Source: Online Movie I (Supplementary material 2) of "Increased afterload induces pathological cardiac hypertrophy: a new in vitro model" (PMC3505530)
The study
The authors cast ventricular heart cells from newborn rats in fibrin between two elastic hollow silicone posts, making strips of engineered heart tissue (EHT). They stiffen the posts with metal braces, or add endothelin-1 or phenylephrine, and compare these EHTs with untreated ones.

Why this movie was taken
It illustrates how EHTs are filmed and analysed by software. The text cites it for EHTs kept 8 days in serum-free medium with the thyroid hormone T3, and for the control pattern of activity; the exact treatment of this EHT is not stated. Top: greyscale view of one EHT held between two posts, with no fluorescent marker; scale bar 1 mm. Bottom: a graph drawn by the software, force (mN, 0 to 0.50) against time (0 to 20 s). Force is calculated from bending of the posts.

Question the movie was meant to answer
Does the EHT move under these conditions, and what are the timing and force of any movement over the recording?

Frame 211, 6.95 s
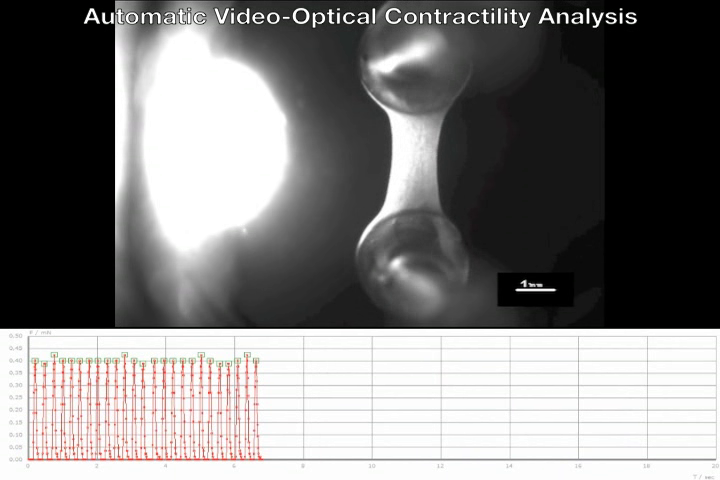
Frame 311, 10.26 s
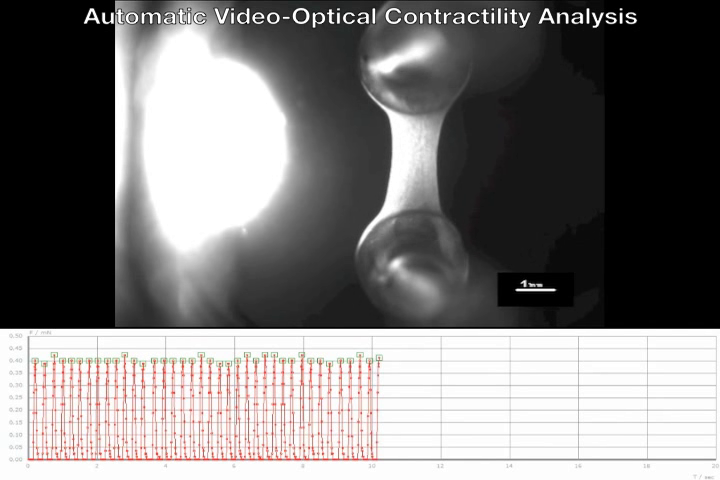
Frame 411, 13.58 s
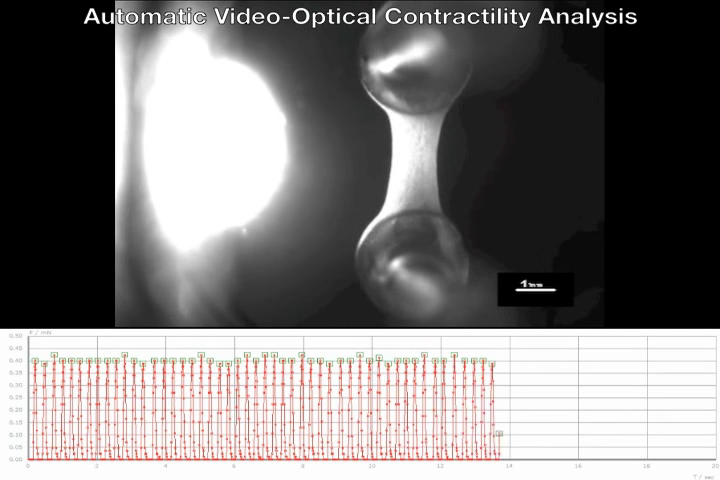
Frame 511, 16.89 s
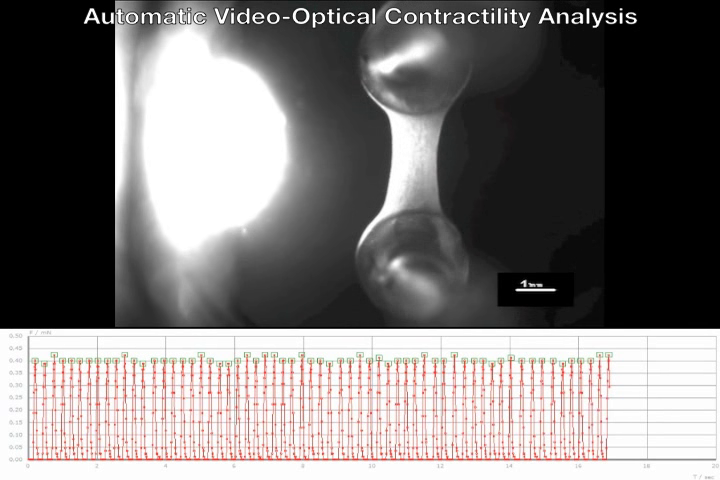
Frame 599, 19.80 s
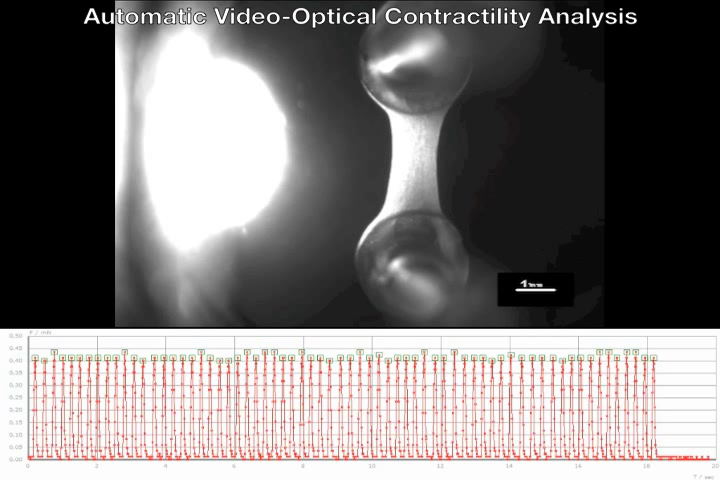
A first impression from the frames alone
A burst of at least 67 beats stops within one cycle, with no slowing or weakening of the last beats. Seen: the last five twitches are full-sized (0.40 to 0.43 mN) and 0.25 to 0.28 s apart. After about 18.1 s both posts stay at the resting span for at least 1.6 s, about six intervals, with no partial or local twitch. The opening rest is shorter than one interval, so the burst may have begun before the recording. Known: rat EHTs given epinephrine can beat in bursts of 8 to 10 s with long silences (PMC4160570); this burst is longer and slower. Inference: excitation was lost, rather than contraction failing. A pacemaker suppressed by its own sodium load would often be expected to slow before stopping, so the all-or-none stop mildly favours a self-sustaining source (re-entry or triggered activity) or sudden exit block. Mechanics alone cannot tell these apart.

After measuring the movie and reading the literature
Heart strip's beating burst stops without slowing
In one film of a lab-grown strip of rat heart tissue, 67 beats at about 3.7 per second end abruptly without slowing or clear weakening; the source paper already describes such bursts and rests as the strips' usual rhythm, but not how a burst ends.

What cannot be tested comes first: this is one burst end, in one strip, filmed mechanically. The only other movie contains no stop, and nothing here measures voltage or calcium. The cause of the stop is therefore open.

What is seen is clear. Heart tissue grown from newborn rat cells twitches 67 times at 3.70 Hz; the last twitch peaks at 18.08 s. The following 1.76 s, more than five times the longest earlier gap, hold no beat. The strip did not slow: the last five intervals average 0.260 s against 0.271 s overall, and only 8 of 61 earlier five-interval windows were faster. Earlier slow spells near 0.31 s recovered. Nor did it clearly weaken. The last beat is larger than 55 of 67, but the last five average 1.5 % below the mean, lower than most earlier windows. At three frames per twitch this may be missed peaks; the software's graph shows two of the last five among its highest. After the stop the posts hold their distance within 1 % of a beat, and no band of the strip twitches alone. The test recovered an added half-pixel twitch in mid-strip; smaller ones could escape.

The first reader called both posts still. Their spacing is, but posts and strip shift together along the axis by a fraction of a pixel, about 3.4 times a second. Contraction of this strip would bring the posts together, so it is not that. A neighbour on the shared rack is possible. The same rhythm was not found between beats of the burst, which neither supports nor excludes it.

The explanation is mostly ordinary. The paper says control strips contract at 4 Hz for 10-15 s, then rest for 10-20 s, and cites this movie; the supplement calls the strip a control. Fig. 5c agrees, since the averaged control rate is far below 4 Hz. This burst, at least 17.9 s, is somewhat longer than stated. A later paper calls such bursts typical of rat tissue with epinephrine.

Loss of excitation, rather than failing contraction, is a fair inference. Preferring re-entry is not, because pacemakers and exit block can also end abruptly. What remains new is small: a measured, unslowed end of one burst, which traces I could not see may already show. I score it low.

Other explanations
Pacing switched off (about 3 %): against, intervals vary 0.241-0.329 s with irregular slow spells and the paper describes spontaneous beating; no pacing log was seen.
Freeze, splice or software fault (about 1 %): against, no exact duplicates, motion continues, raw pixels show the stop.
Contractile failure or damage (about 3 %): against, last beat larger than 55 of 67 and normal relaxation; for, last five beats 1.5 % below the mean.
Exit block with a hidden beating focus: no mechanical sign at the tested sensitivity, but electrically untested. The ripple is not contraction of this strip, since both posts move the same way.
Ripple source: a neighbour beating on the same rack (about 45 %, inference): four EHTs hang in line and the motion is axial. Against: the same test on rest phases within the burst found no such peak near 3.4 Hz (best 4.12 Hz, power 0.18, against 0.57 at 3.44 Hz in the silence), though this strip's own beats confound that test. Vibration remains a rival; only about four cycles were counted.

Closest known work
PMC3505530 (source, opened): same movie, same burst-rest pattern; manner of stopping not described.
PMC4160570 (opened), the nearest other paper: same kind of rat EHT with 50 nM epinephrine, 'typical and reproducible' 4.4-4.6 Hz bursts of 8-10 s with 30-40 s inactivity and stable frequency in the burst. Differs: drug present, shorter and faster bursts, longer rests. Its Supplemental Fig. 3 shows the pattern and was not seen; it may show abrupt ends.
PMC4492769 (opened): rat EHT beating and non-beating phases under hypoxia and reoxygenation; different cause.
PMC4452796 (opened): newborn rat heart cell layers with pauses over 3 s between bursts of faster beats on PDMS; rates over 3 Hz assumed re-entrant. Two-dimensional, mean about 1 Hz. It cites Bub 1998 on bursting rotors; that paper (PMC21500) could not be opened, a lead only.
Left as new: only the measured, unslowed end of one burst.

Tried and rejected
Exact duplicate frames: none. Gradual slowing: none, at three thresholds. Weakening: 1.5 % lower mean over the last five beats, contradicted by the last beat and the graph, and near the sampling limit. Rising rest tension: beat-to-beat minima 0.04-0.48 px, no evident rise. Local twitch: none, with a partial positive control. Camera shake: light spot still, but it is saturated and tracked only by its edge. Burst start: the opening shortening, 0.55 falling to 0.38 px, resembles a post-beat tail, but early frames are blocky, so unsettled. Seven searches plus an eighth found no mechanism study of rat EHT bursts.

